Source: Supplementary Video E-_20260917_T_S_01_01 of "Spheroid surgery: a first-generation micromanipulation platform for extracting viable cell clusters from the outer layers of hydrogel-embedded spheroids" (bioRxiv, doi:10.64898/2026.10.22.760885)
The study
The authors grow spheroids of human cancer cell lines, embed them in a synthetic dextran-based hydrogel (TrueGel3D) under culture medium, and use a hand-steered, pressure-controlled glass micropipette to try to detach cells from the outer layers and place them elsewhere in the gel.

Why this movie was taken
It records an attempt aimed at a single cell of a T-47D (human breast cancer) spheroid. The pipette is filled with trypsin; the protocol uses outward pressure during approach and suction at the target. The view appears to be live Dodt gradient contrast through a 40× water-immersion objective: greyscale, no fluorescent marker, one panel. The object at the right of the first frame is the pipette tip (3.5 to 14 µm outer diameter across the study). No clock or scale bar is visible in the supplied frames; frame interval is not stated, and about half the frames are duplicates.

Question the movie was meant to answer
What happens to the targeted cell, its neighbours and the spheroid when the pipette is used on them?

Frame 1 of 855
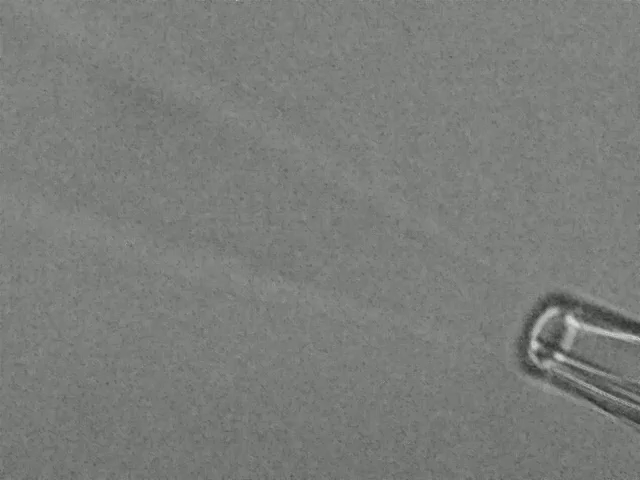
T-47D cells are luminal breast carcinoma cells that keep much of their epithelial character. In spheroids, such cells are known to hold together through calcium-dependent E-cadherin junctions, anchored inside to cortical actin, with desmosomes adding strength. Around them, the crosslinked dextran gel should act as a soft elastic support. Pulling on one outer cell therefore pits suction against its junctions, its neighbours' grip, the stiffness of its cortex and the strength of its membrane. The cell could come away whole, stretch and recoil, tear, or drag its neighbours along.

Trypsin is meant to tip that balance by cutting the extracellular parts of adhesion proteins. Digestion usually takes minutes, however, and calcium makes E-cadherin more resistant, so an immediate effect would more likely be mechanical than enzymatic.

At this moment the system is untested: no cell or spheroid is in focus, and the open pipette tip sits in featureless surroundings, either medium or gel, with no cell visible in its mouth. Two very faint bands fan out ahead of the tip. They may be outflowing trypsin solution, which would fit the outward pressure used during approach, but out-of-focus gel or spheroid edges could look similar. Cell health and adhesion cannot yet be judged.

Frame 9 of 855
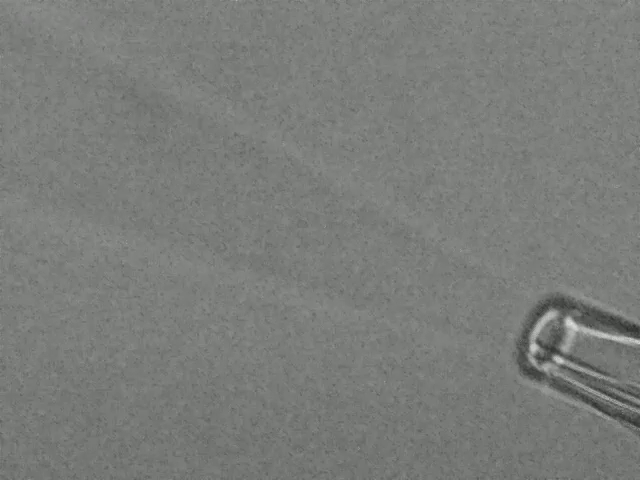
No cell has been touched yet, and the tip holds its place in featureless surroundings with nothing in its mouth, so T-47D adhesion and stiffness remain untested.

The two faint bands persist and still converge on the pipette mouth, which modestly favours outflowing trypsin solution over out-of-focus gel or spheroid edges. Gradient contrast would show such a stream if its refractive index differed slightly from the surroundings. A plume this long and straight would also form more easily in liquid medium than in crosslinked gel, so the tip is probably still in medium. The bands are near the noise, though, and their small shifts say nothing reliable about flow speed.

If this is outflow, the enzyme is being diluted into the medium before it reaches the target. Cells downstream would then meet weak trypsin, and serum inhibitors, if the medium contains them, would blunt it further.

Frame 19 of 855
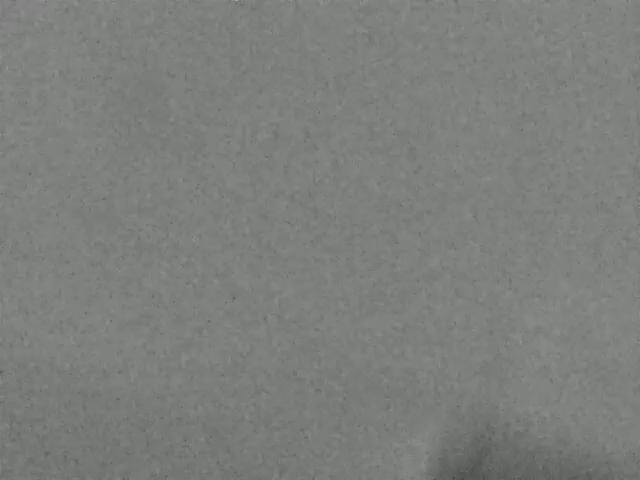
The T-47D cells remain untouched and unseen: the view and the pipette are being repositioned relative to each other, and no cell, spheroid edge or gel boundary has come into focus. The tip stays sharp at first, then blurs, shifts mostly sideways to its own axis and is reduced to a shadow. Defocus alone would not normally carry it so far, so the pipette or the microscope has probably also moved laterally, but the frames cannot say which, or whether the tip is nearing the spheroid.

The two faint bands stay aligned with the mouth while it is sharp and are lost once it blurs. This fits outflow confined near the tip's plane, though defocus would also erase gel edges lying there. If trypsin is flowing, moving the tip shifts where the enzyme is delivered, so no cell in view has yet had a sustained, local exposure that could loosen its junctions.

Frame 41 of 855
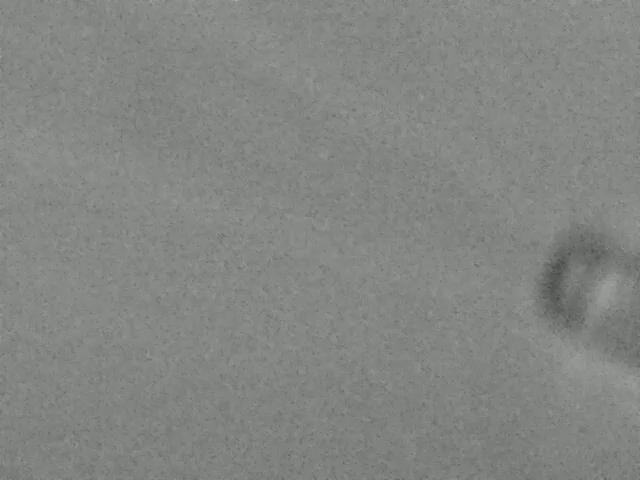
The T-47D cells are still out of view and unloaded. The pipette is lost completely for a stretch and then comes back, first as a blur and then as a recognisable open tip, while no spheroid edge or cell appears. The dark rim and bright bar at the mouth are best read as light refracted by the glass wall, not as a captured cell.

The two faint bands return with the tip and again converge on its mouth. After this excursion, that pairing strengthens the case for outflowing trypsin solution, because gel or spheroid edges would have no reason to stay aligned with the pipette. They could still do so if the view had simply returned to its starting place. If it is outflow, the pressure is probably still outward, keeping the mouth clear but spreading enzyme into the surroundings. Nothing yet tests whether that enzyme can weaken the cells' junctions.

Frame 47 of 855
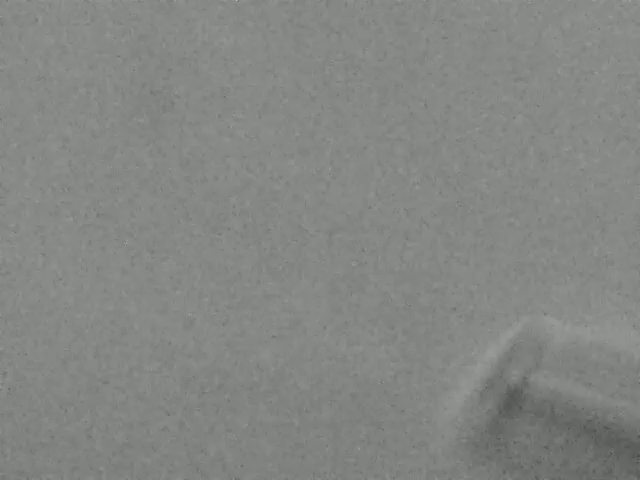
The T-47D cells remain out of view and uncontacted, but the case for trypsin solution leaving the pipette is now stronger. As the open tip sharpens, the two faint bands become clear again, a little weaker than at the start. They begin near the edges of the mouth and spread almost symmetrically about the pipette's axis, as the borders of a jet would and as unrelated gel or spheroid edges need not. Their straightness favours liquid medium ahead of the tip, though their composition and speed cannot be measured.

If this is a jet, an outer cell meeting it would be pushed and sheared as well as exposed to enzyme, so early movement need not mean its junctions had been cut.

The tip then blurs, shifts sideways and its rim turns from dark to bright, probably because focus has passed through it. The bands disappear with it, which does not show that flow stopped.

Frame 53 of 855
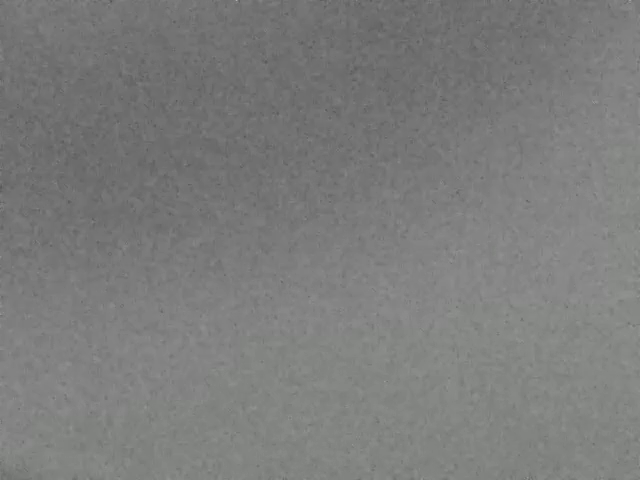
The spheroid may now be entering the light path, though no T-47D cell can be resolved. The pipette tip disappears first, leaving an empty field, and then a broad, soft-edged shadow sweeps in from the side away from where the tip had been. It is far wider than the tip and has no internal structure. A dense ball of cells lying well out of focus would look like this, because its many membranes, nuclei and granules scatter and refract light. The gel's edge, the thicker pipette shaft or an illumination change could also cast it.

The shadow darkens and spreads across more than half the field within a few frames. That speed fits the stage or focus being moved, not cells migrating or the spheroid deforming. With the tip out of view, neither trypsin flow nor its distance from the cells can be judged, so adhesion remains untested.

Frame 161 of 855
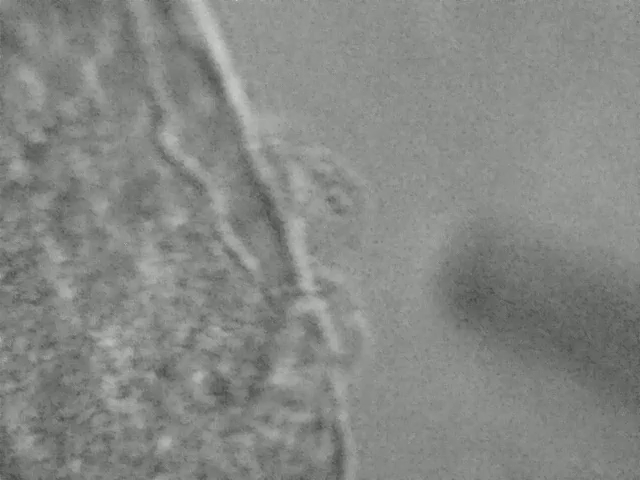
The T-47D spheroid is now in view as an intact, cohesive mass, which supports reading the earlier shadow as its defocused body. Its smooth outer contour fits cells held by strong junctions and surface actomyosin tension, as in other compact epithelial spheroids. Just inside the edge, a wavy line runs roughly parallel to it and probably marks the inner border of one or more flattened outer cells, although a surface fold could look similar. The granular interior does not resolve single cells.

At least two pale, rounded bodies bulge beyond this contour, one containing granules. They could be loosely held outer cells, large blebs or dying cells being shed. A bulge was already present when the edge first came into focus, before any visible contact, so it is not evidence of detachment by the pipette.

The empty tip holds sharp focus near the spheroid for a while, yet the two faint bands seen earlier are not visible ahead of it. Trypsin outflow may have weakened or stopped, or simply gives no contrast here, so enzyme delivery to these cells is unproven. The tip ends this interval blurred beside the sharp edge, hence probably at another height. There is no sign yet that trypsin has loosened the cells.

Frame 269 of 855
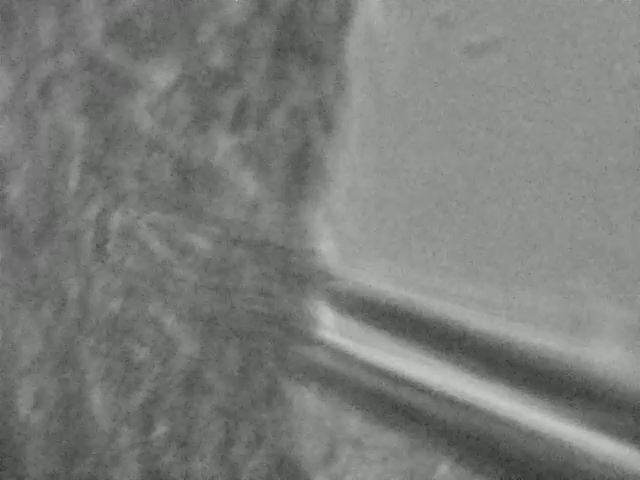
The spheroid is now under mechanical load: the pipette has passed well beyond the targeted outer layer, and the surface dips inward where the shaft crosses it. Beforehand, one pale bulge resolved into a smooth, granular dome, better fitting a single rounded outer cell or large bleb. It kept its shape while the tip faced it, so any outflow caused no obvious loosening or shear.

The tip then advanced quickly past the edge. A faint, mouth-like outline on the shaft's axis now probably marks it deep behind the boundary. It may have entered the tissue or be pressing above or below it; the inward dip favours contact. The boundary stays continuous on either side of the shaft, so intact junctions and cortical tension probably spread the load across neighbours.

The dome is no longer identifiable. It could have been compressed, pushed inward, ruptured or left outside the focal plane, and neither its capture nor trypsin-driven detachment is visible.

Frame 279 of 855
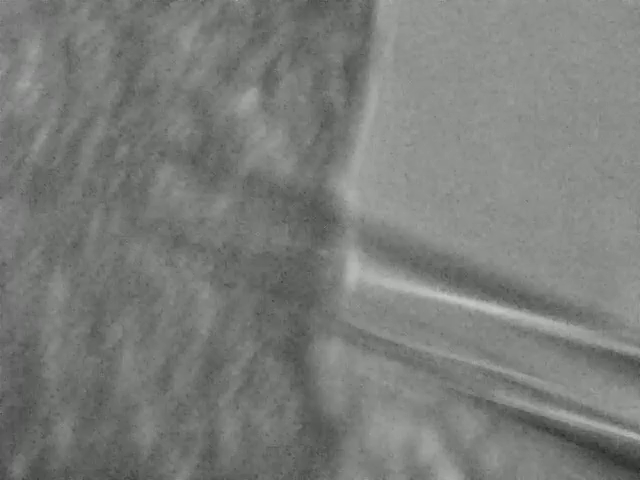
The spheroid is holding together around the pipette, with no cell visibly coming free. The mouth and walls of the tip briefly become clearer behind the spheroid edge, at the same focus as granular tissue, which strengthens the earlier reading that the tip lies deep past the outer layer. Focus or pipette height then changes: the tip fades while the shaft outside sharpens, and the spheroid edge stays well defined beside it. Tissue therefore seems to extend through more than one height, which favours insertion or a deep side indentation over a tip merely lying above, without proving it.

The inward dip looks shallower, but this could be a different optical slice rather than elastic recoil. Oblique streaks now cross much of the tissue. They are parallel over the whole mass and come as its fine granules smear, so they are most likely motion blur as the field shifts, not elongated cells or local pipette strain. The dome has not reappeared, so its cell's fate, and any trypsin effect, remain unresolved.

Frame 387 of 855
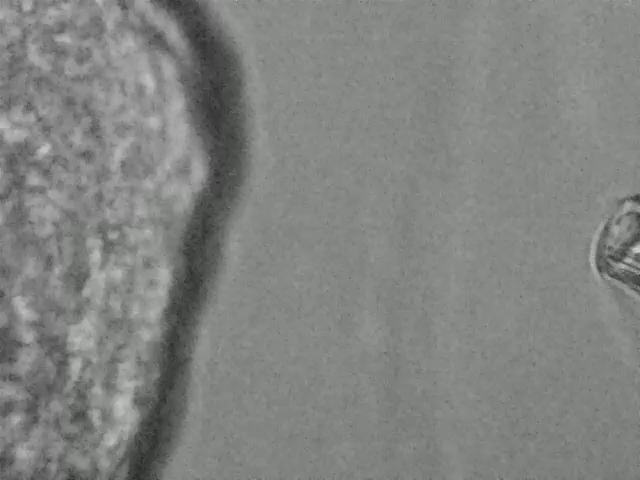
The spheroid has survived the deep indentation as a cohesive mass, though material may have come away on the pipette. While loaded, its edge stayed bent around the shaft, and a dark crease then opened toward the interior beside it. That fits tissue folding as neighbours shared the strain through their junctions, although a tear could look similar. Beside the crease, a pale, smooth body showed first as a shallow dome and soon as a full, thin-rimmed circle with a small bead at its edge. It could be a bleb swelling under pressure, a rounded outer cell pushed outward, or a body already there that came into focus, since focus changed meanwhile. Bright, irregular clumps lay along the shaft and stayed after the tissue left focus. They may be cell fragments or sticky DNA and protein from ruptured cells, or gel debris.

A spheroid edge now stands clear of the pipette with a continuous contour and no visible cavity. Elastic recoil could explain this, but it may be another stretch or height of the surface. The withdrawn tip lies well away from it, and a rounded, granular patch fills the visible part of its mouth. That could be a captured cell or fragment, or only soiled glass. Its origin is unseen, so trypsin cutting cannot be distinguished from mechanical tearing.

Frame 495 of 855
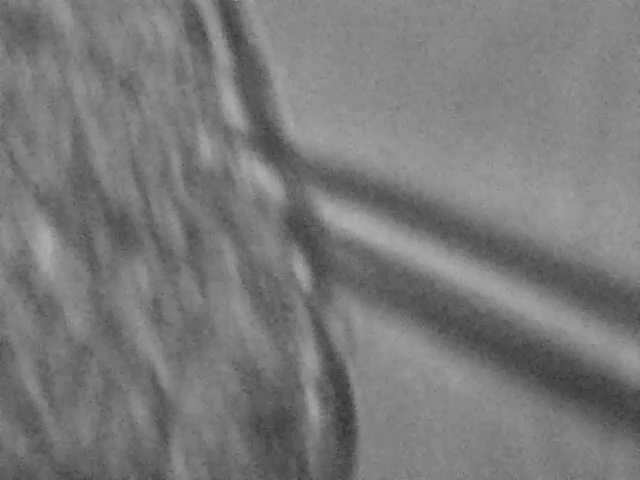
The spheroid takes a second, deeper loading and again stays whole, following the pipette as it is drawn back rather than giving up a cell. The open tip meets the edge, with a small curved rim of material at its mouth, then passes inside. When the field settles, about four mouth-widths of the shaft lie beyond the edge. Mouth, walls and granular tissue are in focus together and the surface is creased around the shaft, strong evidence for insertion or a deep invagination. Pale tissue along the shaft is probably compressed or sheared, though refraction by glass could brighten it too.

The buried length then falls in steps to under two mouth-widths, so the tip is backing out. The spheroid shifts across the field with it, keeping a rounded outline without a visible tear, as expected if friction or suction drags the tissue and its junctions spread the load. Stage movement probably contributes, since the interior repeatedly smears into streaks whose direction swings from nearly sideways to steep. No detachment or trypsin-driven loosening is visible.

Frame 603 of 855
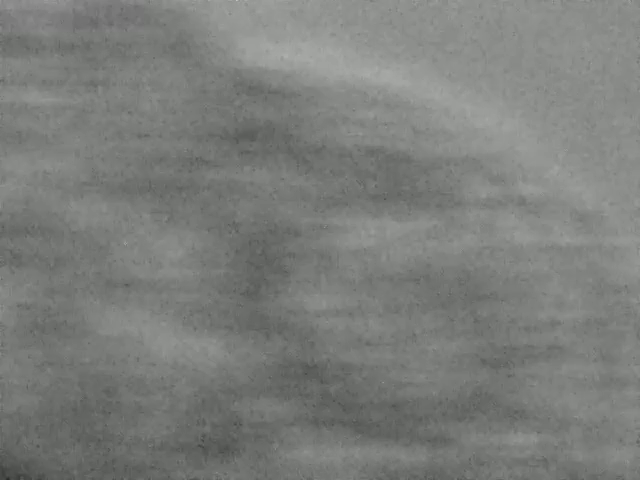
The pipette now grips the outer layer: the spheroid is drawn toward the mouth and material lies inside the tip, though no whole cell comes free. First the tip backs out to the surface. Bright, irregular material sits at its mouth and a small pale bulge beside it, probably squeezed or damaged outer cells or sticky debris. A round, granular body deeper in the tissue may be a rounded cell, but nothing links it to the pipette.

After a shift of the field, the spheroid's outline runs almost straight from both sides to a blunt point at the mouth. Granular material continues about one mouth-width into the glass, and a bright bead sits just outside. This fits suction drawing in cell or tissue while junctions pass the pull into the surrounding layer; a soiled tip pressed on the surface would not by itself draw the outline to a point. Trypsin could have softened the cell, but nothing here separates that from suction. A pale rounded body and bright patches beside the shaft could be a cell, a fragment or debris.

The view then leaves the pipette and shows the spheroid alone, granular and cohesive, before it sweeps past blurred. That motion is probably stage-driven and does not show recoil.

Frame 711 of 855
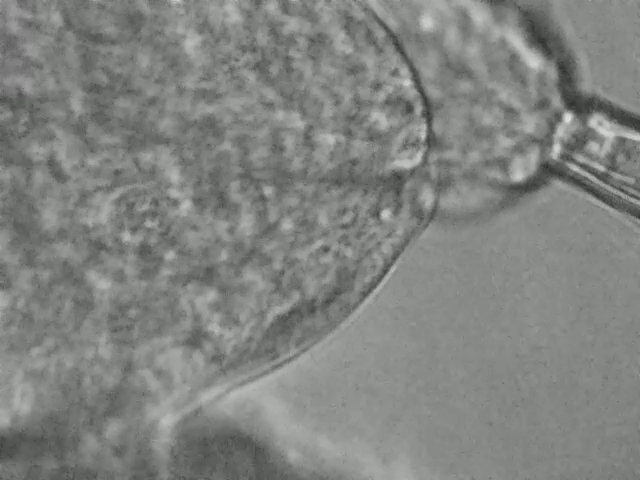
The spheroid is now being pulled rather than indented: the pipette holds its outer layer, and a broad cone of granular tissue tapers into the mouth. Material also shows inside the tip, which fits suction drawing in a tongue of cell or tissue. The cone is far wider than the mouth and seems to include several cells, so the target's junctions are probably dragging its neighbours with it, sharing the load through linked actin networks.

Pipette, cone and spheroid also travel together, by roughly four mouth-widths, past a second, out-of-focus granular mass. View movement alone would have carried that mass along too, so the pipette is probably towing the spheroid or stretching it away from the mass. Suction appears to grip more strongly than trypsin has loosened adhesion.

As focus and position change, a sharp, smooth contour emerges across the cone's base. It could be a cleft opening as the lump separates, but it continues along the spheroid's edge while the cone stays softer, so it is more likely the surface at another height. The gap to the mouth lengthens only slightly, which allows modest stretch but could come from the change of slice. No complete break is visible.

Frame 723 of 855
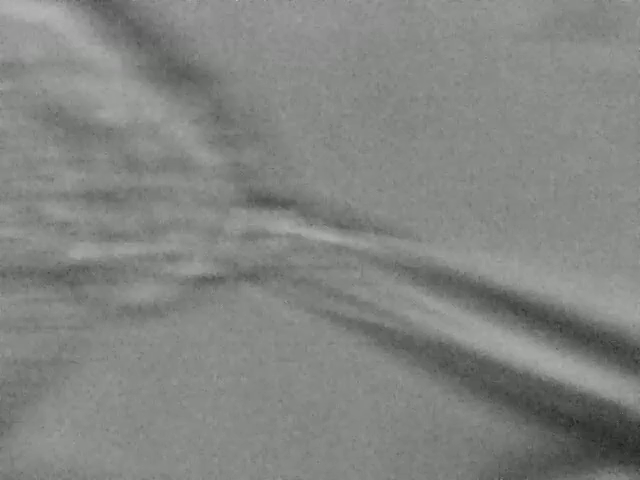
The spheroid and pipette stay joined: the cone of granular tissue still tapers to the mouth with no visible break, so the outer cells' junctions and cortical actin are probably still carrying the load. At first the cone keeps nearly the same length and shape through small shared jolts, suggesting that grip and tissue resistance are close to balanced rather than the lump stretching steadily.

When focus shifts, the smooth contour across the cone's base fades and the tissue looks more continuous from spheroid to mouth. This supports the reading that the contour was the surface at another height, not a cleft opening.

The tapered tissue and tip then travel together, quickly and mostly sideways. The shared displacement fits stage movement, or the pipette towing the whole spheroid, better than recoil after release. The long streaks are motion blur, not drawn-out cells, and they could hide a small tear. No single cell has visibly detached, and trypsin has not visibly weakened the attachment enough to free the lump.

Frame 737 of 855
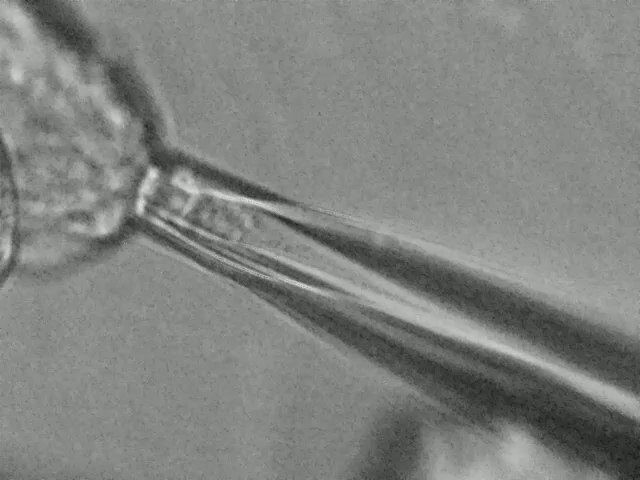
The spheroid's outer tissue stays firmly held by the pipette. Its granular cone narrows abruptly to a bright collar at the mouth, and granular material continues more than one mouth-width inside the tip, crossed near the mouth by a pale line that may be a cell border or a glass reflection. This is strong support for suction having drawn in a tongue of cell or tissue. The tongue does not clearly lengthen while it can be seen sharply, so pull and tissue resistance seem close to balanced, without visible creep.

Tissue, pipette and a second, blurred granular mass beside the shaft shift and return together, keeping nearly the same spacing. The microscope was therefore probably moved here, rather than the pipette towing the spheroid. That mass may be another spheroid or part of this one.

The contour across the cone's base is sharp again along with the mouth, which weakens my reading of it as surface at another height; a fold or partial cleft is possible. Its distance from the mouth barely changes, so neither progressive stretching nor detachment is visible.

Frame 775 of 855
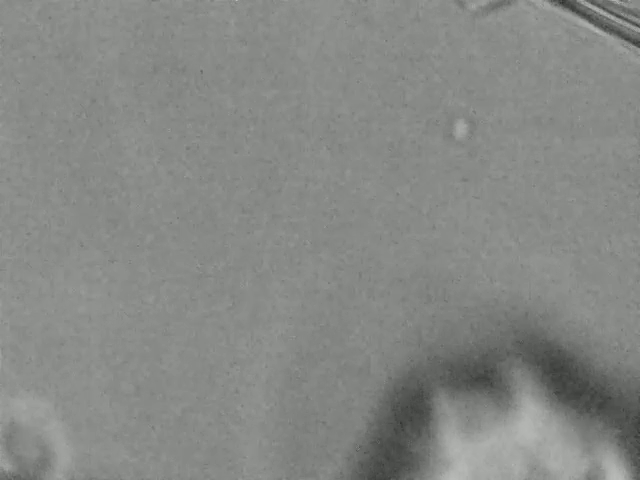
The link between spheroid and pipette has now failed, after holding well enough for the whole T-47D spheroid to be towed. The spheroid follows the tip over about four to five mouth-widths, its tissue still tapering into the mouth, while the second granular mass stays nearly still. This is real towing, so my earlier microscope-movement reading cannot explain this phase, and the mass is probably a separate spheroid.

The end is abrupt. Within two frames the spheroid leaves the field, moving back at least about four mouth-widths, while the second mass keeps its place and focus. Such a fast return fits elastic recoil: the gel, or tissue beyond the view, had been stretched by the tow and pulled the spheroid back once the grip failed. Its surroundings therefore yielded a long way but did hold it. A brief pressure reversal could have helped release it.

A small, ragged, tapered piece is left clinging outside the mouth. It is probably a torn cell or cell fragment, drawn out before its junctions or membrane gave way, though sticky DNA and protein could look similar. Trypsin could have weakened adhesion, but the ragged shape favours tearing over clean single-cell release. A speck, first seen beside the shaft before the break, moves partly with the pipette, so something soft may couple them. A blurred rounded body lies where the spheroid had been, of unseen origin.

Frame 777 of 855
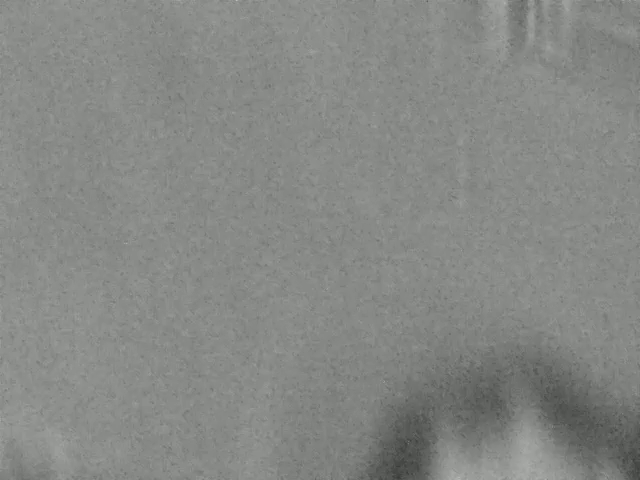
No new response of the T-47D cells can be read here: everything in view is displaced together. The large defocused mass, the small speck, the blurred rounded body and the material at the pipette all shift or smear in the same direction within a frame or two. Because tissue, loose particles and glass share that motion, the field of view was probably moved; spheroid recoil, suction flow or towing would have moved some of them relative to the others.

The mass keeps its broad dark margin and paler peaks apart from the smear, so it probably moved without deforming. It has stayed in view since before the link failed, so it is the neighbouring mass and not the spheroid that was just released; the wound site, if there is one, is out of view. The speck has no visible independent drift, but that cannot tell us whether gel holds it. The ragged piece at the mouth is now unresolved, so its retention, its viability and any trypsin contribution to its release remain open.

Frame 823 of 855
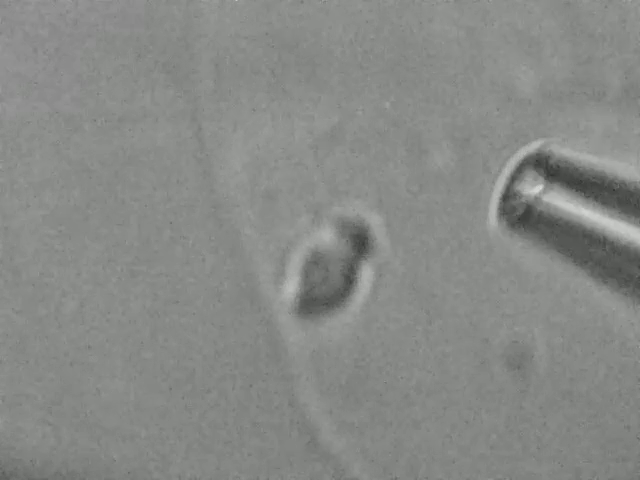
The tissue that came away from the spheroid is now expelled into the surroundings, so the attempt ends in detachment and transfer of material. In focus, the piece clinging to the mouth is a thin-walled, faintly granular body, so it could include a whole cell. Elongated dark material appears inside the glass and is soon gone, while the body swings on the rim until it hangs from one side. It is then suddenly clear of the tip, briefly trailing a tapered tail toward the mouth, as a viscous or sticky attachment would when pulled out. Outward pressure probably overcame its adhesion to the glass.

The released body has two unequal lobes, perhaps a squeezed cell with a bleb, a cell with a fragment, or two small remnants. It travels about four mouth-widths out, drifts back by roughly two-fifths of that, then stays put. The pipette does not move meanwhile, so the return is real; gel recoil, backflow or mild suction could explain it. A faint curved line becomes visible with the expulsion and the body settles beside it. It may be the border of the expelled fluid or of a pocket opened in the gel. The body's darker appearance probably reflects focus. Membrane integrity, viability and trypsin's contribution remain unknown.

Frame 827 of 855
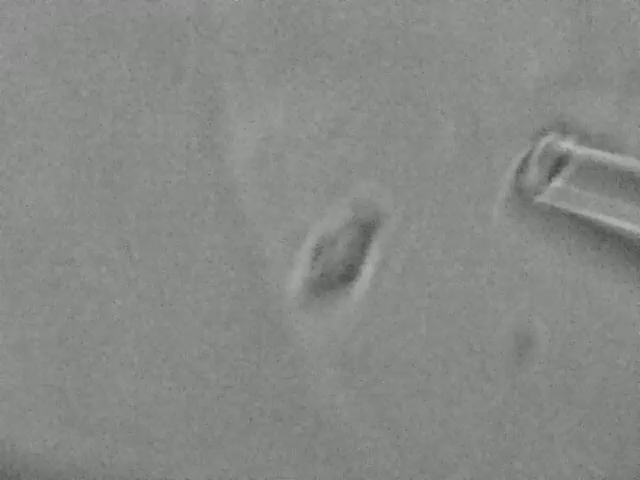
The expelled T-47D material stays where it was left, with no sign of being drawn back or pushed farther away. The body, the nearby speck and the pipette make one small shift and return together, with their spacing almost unchanged, so the view moved rather than the cell. Pressure at the mouth is therefore probably near balance, or gel is holding the body against weak flow; so short an interval cannot separate these.

The body now looks paler and slimmer, and its two lobes merge into one tapered outline. Because the pipette walls sharpen and the faint curved line fades at the same time, this is most likely a different focal slice, not swelling, shrinkage or lysis. The continuous outline modestly favours one connected cell or remnant over two loose pieces. A dark patch inside the mouth may be leftover cell material or the glass rim. Viability remains unknown.

